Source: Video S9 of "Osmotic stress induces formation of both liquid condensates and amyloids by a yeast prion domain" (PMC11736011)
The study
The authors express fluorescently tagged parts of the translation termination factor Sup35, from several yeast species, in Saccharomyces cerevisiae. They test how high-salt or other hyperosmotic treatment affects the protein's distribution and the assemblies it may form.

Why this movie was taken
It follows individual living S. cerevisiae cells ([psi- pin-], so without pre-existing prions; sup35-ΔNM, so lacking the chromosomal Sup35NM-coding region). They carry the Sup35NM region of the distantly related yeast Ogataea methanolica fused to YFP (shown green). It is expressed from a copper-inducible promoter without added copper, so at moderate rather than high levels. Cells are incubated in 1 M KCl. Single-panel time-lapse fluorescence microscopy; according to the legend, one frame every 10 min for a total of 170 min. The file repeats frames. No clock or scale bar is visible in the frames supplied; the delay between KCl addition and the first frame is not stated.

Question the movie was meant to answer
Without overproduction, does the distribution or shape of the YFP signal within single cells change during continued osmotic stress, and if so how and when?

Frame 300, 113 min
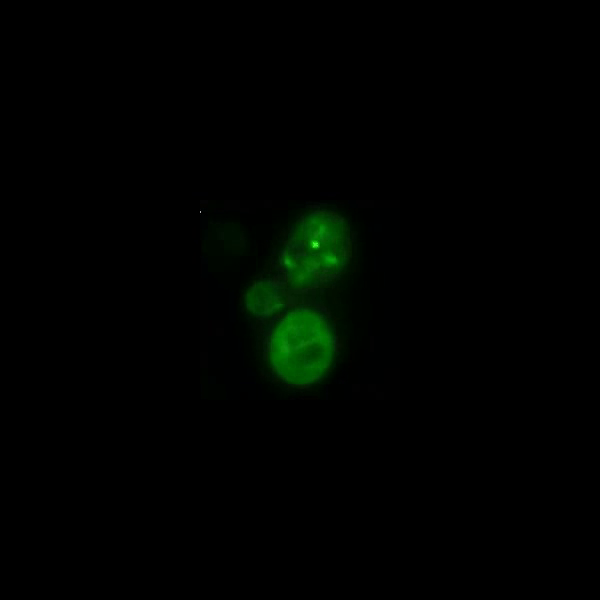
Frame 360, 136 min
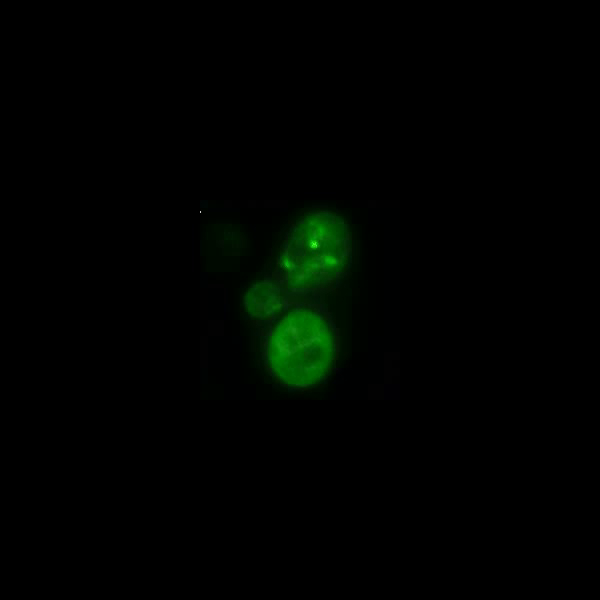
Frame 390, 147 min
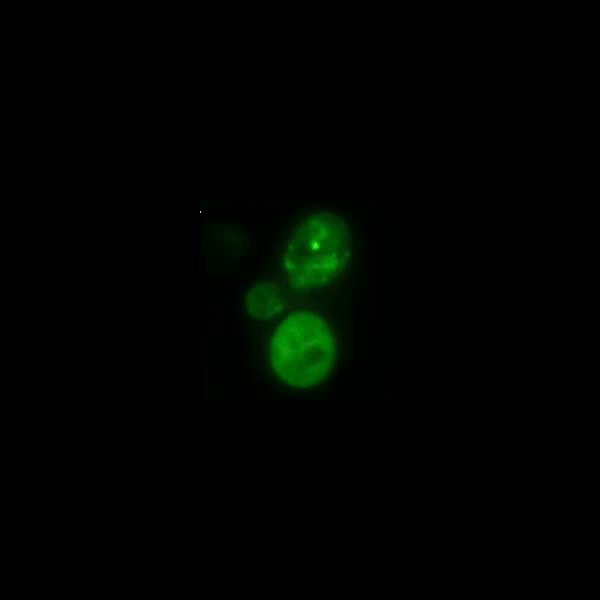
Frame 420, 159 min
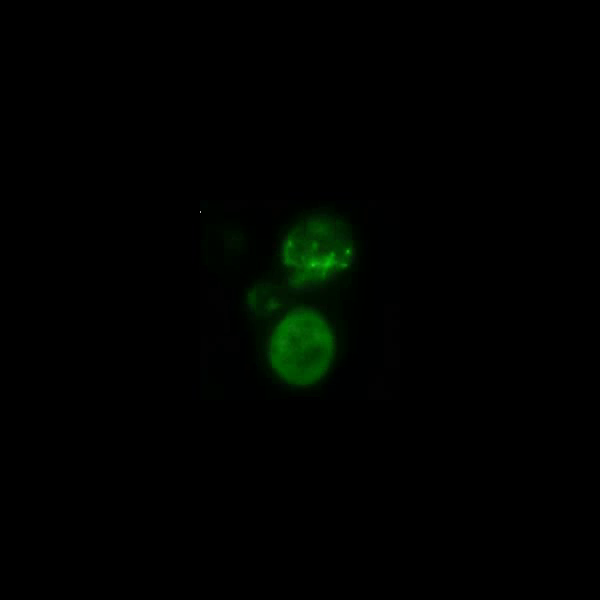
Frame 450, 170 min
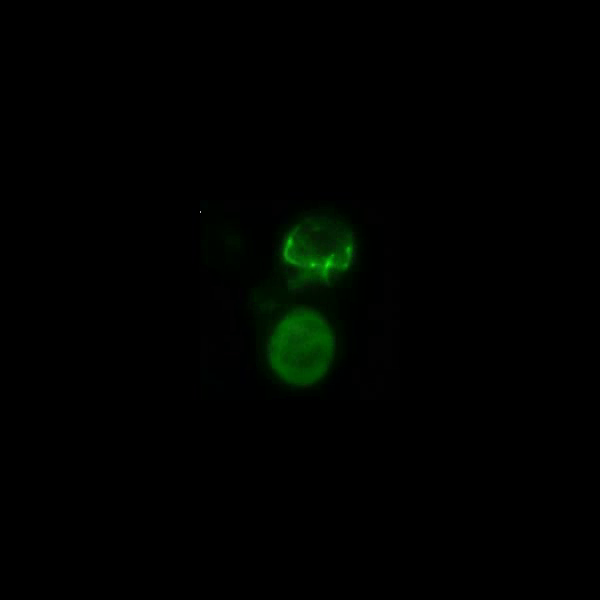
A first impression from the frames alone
Abrupt switch from a long-lived compact focus to strands, with the diffuse pool draining within two sampling intervals. Frames: for most of the movie the upper cell keeps one compact central focus and two soft patches. Between 147 and 159 min the focus fades while cortical spots, a dot and a slanting streak stand out. By 170 min arcs and streaks hold about a third of the cell's signal and the interior is dark, although the cell's total keeps pace with the lower cell. Established: nucleated polymerisation has a delay followed by fast growth at the expense of soluble protein. Inference: a late nucleation event without copper induction starts a growing form that also starves the old focus. If the focus was reversible, it would dissolve as the soluble pool falls below the level that sustains it, without ever becoming a filament itself. One cell cannot prove this, and a changing vacuole could contribute.

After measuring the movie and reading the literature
Late strands form as focus and haze fade
In one salt-stressed yeast cell, a long-lasting protein dot and part of the evenly spread protein signal fade over two time steps while bright strands appear, but one cell in one optical plane cannot show which change causes which.

Sup35NM from O. methanolica first gathers into droplets in salt-stressed yeast and can later form filaments. The first reader saw one cell keep a compact focus and then switch to strands while its diffuse signal drained. Whether the strands cause the focus to dissolve cannot be tested here: there is one plane, one image about every 10 min, and no amyloid dye or bleaching.

The pixels support the switch in 1 of 1 converting cell. The movie holds 16 distinct images. Against the lower cell, the focus falls 1.64 > 0.97 > 0.54 over the last three, cytoplasm beside it 0.88 > 0.66 > 0.49 and the top 0.62 > 0.47 > 0.37, while the left rim rises 0.48 > 0.92 > 1.37. The total does not drop. Strand share is nearer a quarter than a third. The drain is regional: the left-middle region rises and the smoothed whole-cell background stays level, perhaps from strand haze.

One sister movie of three repeats it. In S8, mother and bud interiors fall 41 > 26 > 15 and 44 > 27 > 17, though neighbours also fall by about 11 to 22% and the mother's total declines. S7 and S6 show strands without a clean drain.

The count also cuts the other way. Of the two S9 cells that begin with puncta, the lower one loses them early and never forms strands. Droplets can therefore dissolve without filaments, and the upper focus might have done so by coincidence. Strands also overlie older soft patches more than rotated controls give (3.48 against at most 2.71 for block 14; weaker for block 15), which favours the authors' direct conversion at those sites. My preferred account, growth at the expense of a soluble pool that also sustains the focus, is put at 0.55.

The small neighbour dims in the same images (0.58 > 0.38 > 0.24). Shared cytoplasm would explain it, but no bridge is visible, lysis is possible, and an unrelated faint cell dims as well, so this is a weak lead.

The paper reports the conversion and prints these cells in Fig. 9C, where the darker interior and faded small cell are visible without comment in the passages read. Its nearest precedent reports other Sup35 dots vanishing as rings start; drained pools and fibrils fed by dissolving droplets are also published. The finding is real, mostly expected, and a new case of a known kind.

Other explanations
1. Direct conversion at condensate sites (the authors' wording), about 0.25. For: block 12 contrast under block 14 strands is 3.48-fold, above all 33 rotated controls (maximum 2.71), focus excluded; S7 puncta give way to strands. Against or weak: block 15 strands versus block 12, 6% of rotations as high (blocks 4, 8, 13: 6%, 9%, 3%); blocks 0 and 2 to block 14, 27% and 6%; rotations are not independent. No strand replaces the central focus.
2. The focus dissolves by itself, as salt-adapted puncta did in the lower cell, and only coincides with strands, about 0.10. For: lower-cell puncta vanish by block 4 without strands. Against: the focus had lasted about 100 min and goes in exactly the strand-forming steps.
3. Shift of focal plane or cell shape, about 0.08. For: upper-cell edge sharpness 0.058 > 0.089 > 0.103; lower-cell 0.103 > 0.127 > 0.126 also rises; the halo between cells falls 28 > 16 > 14. Against: lower-cell sharpness stays within its earlier range 0.089-0.143; S8 shows the same kind of change.
4. Display offset or bleaching alone, under 0.05 for the strands, which no rescaling makes; it does contribute to the dimming of faint objects (far cell).
5. Vacuole swelling or cell death. Not excluded; no marker. It does not explain the slanting streak.

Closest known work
Nearest, PMC4287349 (opened): overproduced Sup35 in [PIN+] yeast; dots away from the vacuole disappear by the time rings start to grow from one perivacuolar dot. Same: other dots lost as rings grow. Differs: S. cerevisiae protein, [PIN+], no salt.
PMC5971205 (opened): huntingtin exon 1; dim liquid-like assemblies can last hours before a bright fibrillar one grows and sequesters the cell's fluorescence. Same: delay, fast switch, drained pool. Differs: another protein, that time course in mammalian cells, and growth from the edge of a dim assembly.
PMC10533390 (opened): hnRNPA1 domain in vitro; fibrils recruit monomer from the dilute phase or from dissolving smaller droplets. Same mechanism as inferred; in vitro.
PMC5427932 (opened): 4D imaging of Sup35 foci becoming rings, lines or dots.
PMC11736011 (source, opened): the conversion itself, in these cells.
PMC10526957, PMC8368079, PMC13566377: search openings only.
Left as new: single-cell timing of focus loss and regional dimming for the O. methanolica protein at moderate expression, in one cell plus one S8 pair.

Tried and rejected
Whole-cell median and smoothed background did not show depletion; strand haze is a possible but untested reason. Central box dropped as independent evidence because it contains the focus. S7 automatic levels: 20th percentile rises with display brightness in 7 of 8 segmented objects between frames 91 and 151 or stays level, and falls only in one very bright merged object, so no support for a drain. S6 by eye only: strands and puncta coexist for several images. Rotation test uses one cell. Upper-cell edge radii were unstable in early blocks. A gain-and-offset estimate of mine for the small cell (about 42 and 38 predicted, 29 and 17 measured) rests on a halo that the upper cell itself feeds, so it is weak.

